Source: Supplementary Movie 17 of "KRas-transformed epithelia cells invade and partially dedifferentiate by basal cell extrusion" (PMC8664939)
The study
The authors use the transparent epidermis of living zebrafish embryos as a model of a simple epithelium. They express EGFP-labelled KRas V12 mosaically from the krt4 promoter in the outer epidermal layer (periderm), film the cells by confocal microscopy in anaesthetised embryos, and follow their fate. EGFP-CAAX is the control in the study.

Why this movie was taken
It is one of several close time-lapse views of KRas V12 cells within the epidermis. Green is most likely EGFP-KRas V12; the outlined cells suggest the version with EGFP tethered directly to KRas, but this is not stated. Red is probably Lifeact-mCherry, an actin marker in the periderm; cells without green would then be non-expressing neighbours. The exact line, embryo age and any p53 knockdown are not given for this movie. Single panel; the printed clock (hh:mm) runs from 00:00 to 03:15, about 15 min per frame if evenly spaced. No scale bar is visible.

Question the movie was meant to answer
What happens to individual KRas V12-expressing cells in the epidermis over about three hours, in position, shape and fluorescence?

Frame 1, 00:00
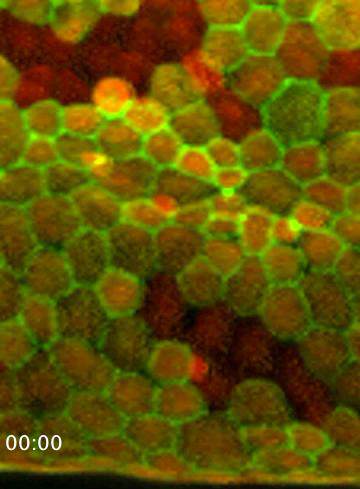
The periderm is the embryo's outermost epidermal layer, a sheet of flat polygonal cells sealed by tight and adherens junctions, with actin supporting their borders and apical surfaces. It normally keeps its barrier intact by matching cell loss to the available space. Here the krt4 promoter drives KRas V12, locked in its GTP-bound signalling state, in many of these cells. In other epithelia, such cells can be extruded apically or basally, or stay and proliferate, partly depending on their neighbours; this movie asks which fate individual cells take.

At the start, KRas V12 cells are the majority and form a continuous sheet, their EGFP tracing the cell borders as expected for lipid-anchored Ras. Cells lacking EGFP, probably non-expressing neighbours, remain in patches. The sheet is uneven: broad, dim cells surround a band of small cells with stronger EGFP and probable Lifeact signal, suggesting that these are contracted, crowded or recently divided. One rounded, bright cell beside a non-expressing patch has lost its polygonal outline; it could be extruding, dying or entering mitosis. Small, compact Lifeact-bright bodies between cells may be shrunken cells or fragments. A single projected view cannot show whether any of these have left the layer.

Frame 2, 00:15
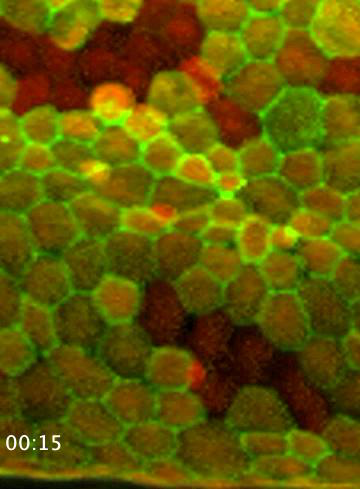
Over this quarter hour the periderm holds its arrangement. KRas V12 cells keep the same neighbours and their EGFP-lined borders stay closed, while the whole sheet shifts slightly together, more likely from embryo growth or drift than from migration. No cell clearly divides or leaves the layer.

The rounded cell beside the non-expressing patch remains round and has not fragmented, so it is in a sustained state rather than rapid collapse. Its strongest EGFP still lies where it meets KRas V12 neighbours, probably because membranes there are folded, stacked or steeply angled; more KRas at that contact is also possible. Extrusion remains plausible, but 15 minutes of rounding does not rule out mitosis.

In the crowded band, the smallest cell beside the EGFP-dense junction looks marginally tighter, as if its apex were contracting, but the difference is too small to call. The compact Lifeact-bright bodies also persist between the same cells, so neither clearance nor shedding is evident yet.

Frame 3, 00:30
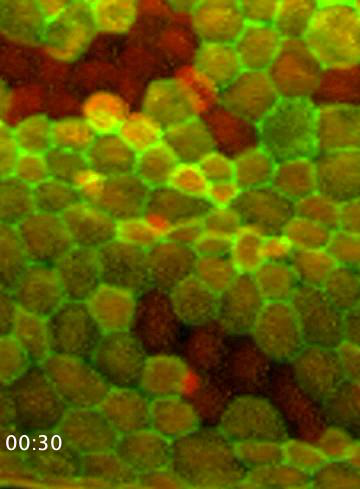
Contraction in the crowded band is proving local and reversible rather than a steady squeeze. The smallest KRas V12 cell, which I thought might be tightening, has instead opened into a clearer triangle while the EGFP-dense junction below it has shrunk, so the earlier hint of apical constriction there is not supported. Its larger neighbour shows a slight opposite trend: its EGFP rim looks thicker and its Lifeact-rich interior slightly smaller. Neighbouring cells joined by adherens junctions probably pass tension back and forth, so one can narrow as the next relaxes, though changes this small could also come from tilt or focus.

The rounded cell beside the non-expressing patch is still round and undivided after 30 minutes, making ordinary mitosis less likely. It also keeps contact with its KRas V12 neighbours, so it has not been shed. The compact Lifeact-bright bodies remain in place, and the surrounding borders stay closed.

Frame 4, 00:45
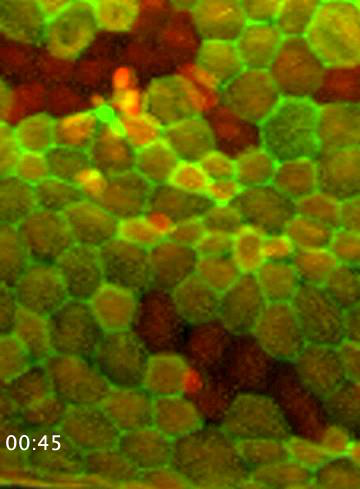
The rounded KRas V12 cell beside the non-expressing patch has broken apart within 15 minutes, so its long rounded phase ended in rapid collapse. Unequal pieces replace it: Lifeact-rich, bleb-like bodies lie over the non-expressing cells, while very dense EGFP knots remain at its former contact with KRas V12 neighbours. Two matched daughters would be expected from division, so mitosis is now unlikely for this cell. It may be fragmenting by apoptosis, with actomyosin pinching off blebs. It may also be extruding basally: other work reports that KRas V12 periderm cells pinch off their apical membrane as they leave this way (PMC9618776), which could strand EGFP-KRas in a knot at the junction while Lifeact-rich parts of the cell go elsewhere. Without a death marker or depth view, neither route is established.

The KRas V12 cell below has lengthened toward the EGFP knots, and no open gap is visible, suggesting that neighbours are filling the vacated space and keeping the barrier closed.

Farther away, near the embryo's margin, a broad, dim KRas V12 cell that was one polygon at 00:30 is now crossed by an EGFP-lined border that splits its old outline in two, most likely cytokinesis. The older compact bodies persist, and the crowded band is little changed.

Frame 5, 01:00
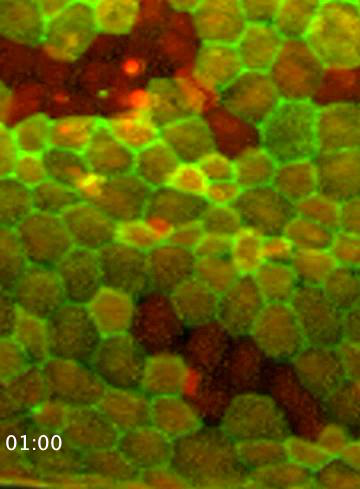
The remains of the collapsed KRas V12 cell are now being dispersed while its neighbours finish closing the site. One Lifeact-rich body has separated over the non-expressing patch, covering only about a tenth of the rounded cell's area. Another lies against the adjoining KRas V12 cell, and smaller specks, one EGFP-positive, are scattered nearby. This favours fragmentation over the exit of one intact cell, although a cell body below the layer could be out of view. The pieces may be loose on the apical surface, beneath the sheet, or already engulfed by neighbours; depth would be needed to tell. The large EGFP knots have shrunk to one dense vertex, and the KRas V12 cell below now reaches it with a pointed apex between closed borders, probably drawn in by junctional tension.

A second body, an older compact one lying between KRas V12 cells, has become irregular, with a Lifeact-positive piece beside it, so it may also be breaking up.

The KRas V12 cell near the embryo's margin now looks divided. Its two parts have drawn apart into separate cells, with a dense EGFP spot between them where a midbody or a folded new junction would be expected. One is smaller and brighter, so the apical areas are unequal, but two cells stand where there was one.

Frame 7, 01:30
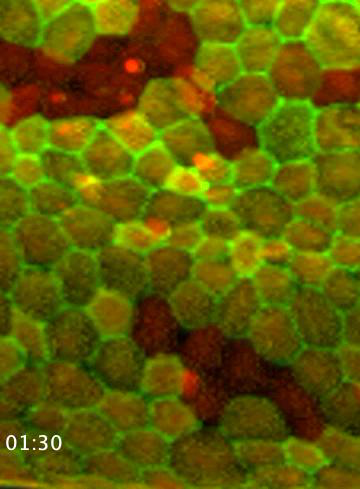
The epithelium has largely repaired the collapse site while the remains are cleared or moved. The KRas V12 cell beneath the former EGFP knots is now a clean, closed polygon reaching a single small vertex, so neighbours have kept the barrier sealed. The EGFP-negative patch beside it has not lost ground: its exposed area is slightly larger now that the pieces lying over it have gone. Compact Lifeact-rich spots sit within the outlines of both KRas V12 cells flanking the site, as expected if neighbours engulfed some fragments, though overlying pieces would look the same.

The Lifeact-rich body against that site first appeared about one cell width farther along the patch edge, elongated, and then vanished from there. Its EGFP-positive companion had already gone. A similar body now lies over the crowded band, three to four cell widths away. It may be the same body, carried by a phagocyte, moving as an extruded cell fragment, or displaced as loose debris; it may also be a new bleb from a local cell. Fifteen-minute sampling cannot decide. The rounder fragment stays put over the patch, so it is probably attached or engulfed.

Beside the new body, the brightest KRas V12 cell has a thicker EGFP rim and a narrower interior without a smaller outline, so membrane is gathering there more clearly than the cell is shrinking. The two cells from the division near the embryo's margin remain separate, and the EGFP spot between them has dimmed, as it would while a midbody or new junction resolves.

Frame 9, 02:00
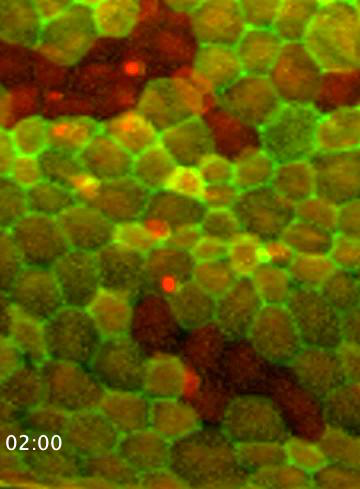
A piece of the collapsed cell is probably being carried, or is itself moving, across the epidermis while the sheet stays sealed. The Lifeact-rich body left the crowded band and appeared about four cell widths away over another KRas V12 cell by 01:45. It then turned and now sits nearly three cells to the side, near the lower non-expressing patch. The cell it first covered is an intact polygon, so a local bleb is unlikely. If this is one body, its speed, change of direction and rounding, with a small EGFP-positive portion perhaps visible on the way, fit cargo in a roaming phagocyte; neutrophils and macrophages take up pieces of Ras-transformed cells in zebrafish skin (PMC3001901). A motile fragment left by basal extrusion is the main alternative: it would also carry Lifeact but little EGFP. The body covers only about a tenth of the rounded cell's area, so it is not obviously a whole cell. Loose debris could also drift.

A new EGFP-dense knot has built up between the EGFP-rimmed KRas V12 cell, elsewhere in the band, and its small, Lifeact-rich neighbour; it was small at 01:45 and is much larger now. Membrane is probably bunching at a shrinking junction or forming a bleb. Similar knots accompanied the earlier collapse, but both cells remain intact. The once-triangular cell has kept opening and is now roughly half as large again as at 00:30, so it is relaxing rather than constricting.

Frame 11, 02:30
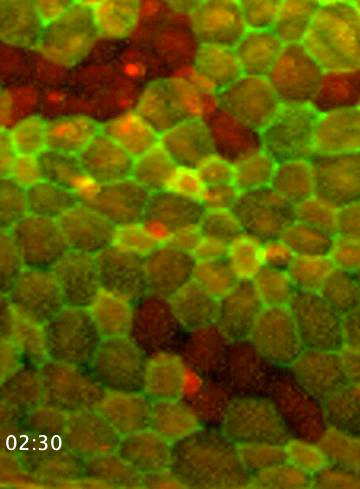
The travelling body has moved on again, still fitting either phagocyte cargo or a motile fragment of the collapsed cell. It left its KRas V12 cell by 02:15, when the compact Lifeact-bright body at the edge of the lower non-expressing patch, in place since the start, briefly gained a second, brighter lobe more than three cell widths from the traveller's last position. By 02:30 that lobe was gone and the resident body was back to its earlier size. If the lobe was the travelling body, it stopped there without removing the resident one, which must be more firmly attached or already engulfed. Loose debris passing over it would look similar, and its destination is not clear.

In the crowded band, the EGFP knot between the EGFP-rimmed KRas V12 cell and its small neighbour has persisted for half an hour, so it is not a momentary fold, though it is now slightly narrower. The small neighbour has become rounder, with a darker margin below, and may be retracting from its border. This resembles the rounded cell before its collapse, but neither cell has fragmented and the surrounding sheet remains closed.

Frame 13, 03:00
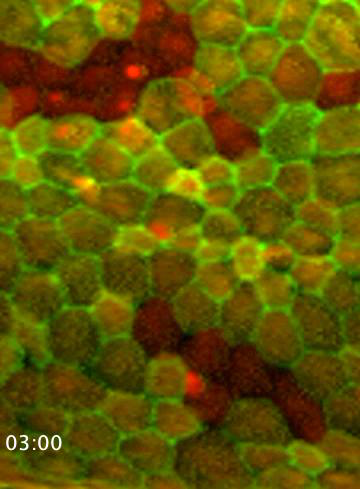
The crowded band is partly relieving local stress without losing a cell. The EGFP knot between the EGFP-rimmed KRas V12 cell and its small, Lifeact-rich neighbour had already shrunk by 02:45, and by 03:00 it is a small spot at the upper end of that border, with an ordinary border below it. The small cell is now less rounded, though its darker lower margin persists. Most of the bunched membrane has probably flattened, been endocytosed or tilted out of focus. My comparison with the rounded cell before its collapse is therefore weakened: here a knot that stayed large for about three quarters of an hour has dwindled without visible fragmentation.

Higher in the band, the brightest KRas V12 cell has drawn in the tail along its lower side, and its interior looks less clearly outlined. The tiny cell below fills in where the tail was, but it had already widened earlier and gained little area in this interval. Junctional tension could link the two, with the brightest cell perhaps compacting slightly. It has not left the layer.

The travelling body has not clearly reappeared. The stationary fragments persist, so clearance of the remains is incomplete.

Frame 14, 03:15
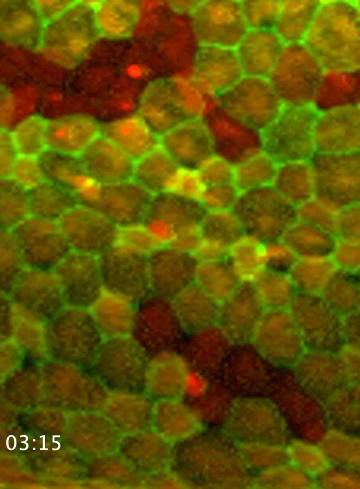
Two KRas V12 cells in the crowded band are again bunching membrane at their borders. The EGFP knot between the EGFP-rimmed cell and its small, Lifeact-rich neighbour has grown back from a small remnant into a compact, rounded spot, now at the upper end of their border. The junction may contract and relax in pulses, though repeated blebbing or a fold passing through focus would look similar. Both cells remain whole.

The brightest cell higher in the band has become more ragged. Its rim no longer encloses a clear polygon, and an EGFP-dense spot has reappeared at its lower corner, next to the tiny cell, where one was present around 01:30. Slight compaction fits best, possibly early extrusion or death, but it has neither fragmented nor left the layer.

Most other cells keep their places and closed borders, and the stationary fragments remain uncleared. Over these three hours, KRas V12 cells have mostly stayed in the sheet: one clearly collapsed, one near the embryo's margin very probably divided between 00:30 and 00:45 and is still two cells, and several changed apical area. Why the first cell failed, whether its remains left apically or basally, and whether KRas V12 caused it cannot be read from this movie.

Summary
The periderm seals the embryo as a single sheet of cells joined at tensioned borders, so a failing cell must be removed while its neighbours keep the barrier closed. KRas V12 cells formed most of this sheet, around patches lacking EGFP. One rounded KRas V12 cell beside a patch stayed whole through 00:30, then broke into unequal Lifeact-rich pieces by 00:45, leaving dense EGFP knots at its junctions. Apoptotic fragmentation or basal extrusion with apical membrane pinched off could produce this. Neighbours had closed the site by 01:30, with no visible gap. One body, if it was the same one, then moved across the epidermis at up to four cell widths per 15 minutes until about 02:15, while other fragments stayed over the patch to 03:15. Near the embryo's margin, one KRas V12 cell very probably divided between 00:30 and 00:45.

In the crowded band, the small triangular cell opened steadily until about 02:00. An EGFP knot beside the EGFP-rimmed cell grew large by 02:00, dwindled to a small spot at 03:00 and grew again at 03:15. The brightest cell became slightly smaller and more ragged from 02:30 to 03:15. Junctional tension may link these changes, but it was not measured.

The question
The movie answers this partly. Most KRas V12 cells kept their neighbours, polygonal shape and border EGFP over 03:15 (compare 00:30 with 03:15), apart from an early shared drift. One cell rounded and collapsed: it is whole at 00:00 and 00:30, fragmented at 00:45, and its site is closed by 01:30. One cell split: single at 00:30, crossed by a border at 00:45, two cells with an EGFP spot between them at 01:00, and still two at 03:15. Others changed apical area or gathered EGFP at a border (01:30, 02:30, 03:15). The movie cannot establish apoptosis, the direction of exit, or whether KRas V12 caused the collapse or the division, because it has no depth view, death or nuclear marker, or EGFP-CAAX control.

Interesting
1. The collapsed cell bordered a patch lacking EGFP, while many others at such borders survived. Another film of the study also shows bright cells beside such a patch breaking into pieces. Contact with non-expressing neighbours might favour elimination, but two examples make this very uncertain. Compare loss rates at borders and within KRas V12 regions, with EGFP-CAAX mosaics and a caspase reporter.

2. EGFP stayed in knots at the junction while Lifeact-rich pieces, one of them mobile and almost free of EGFP, went elsewhere. Basally extruding KRas V12 cells are reported to pinch off their apical membrane (PMC9618776), so the traveller could be part of an extruded cell. It could equally be cargo in a phagocyte, since leukocytes take up pieces of Ras-transformed cells in zebrafish skin (PMC3001901). It covers only about a tenth of the rounded cell's area, which makes a whole cell less likely. I am confident that fragments persisted and that one moved if it was a single body, but not about what moved it. Fast three-dimensional imaging with nuclear, macrophage and neutrophil markers would separate these.

3. The EGFP knot in the crowded band grew and shrank without visible cell loss, and the same small cell had another knot on its opposite side at 00:00 to 00:30. Bunched membrane alone therefore need not predict death. I am moderately sure the signal varied, but focus could contribute. Image z-stacks each minute with myosin and E-cadherin reporters and an independent membrane marker, then cut junctions by laser to test tension.

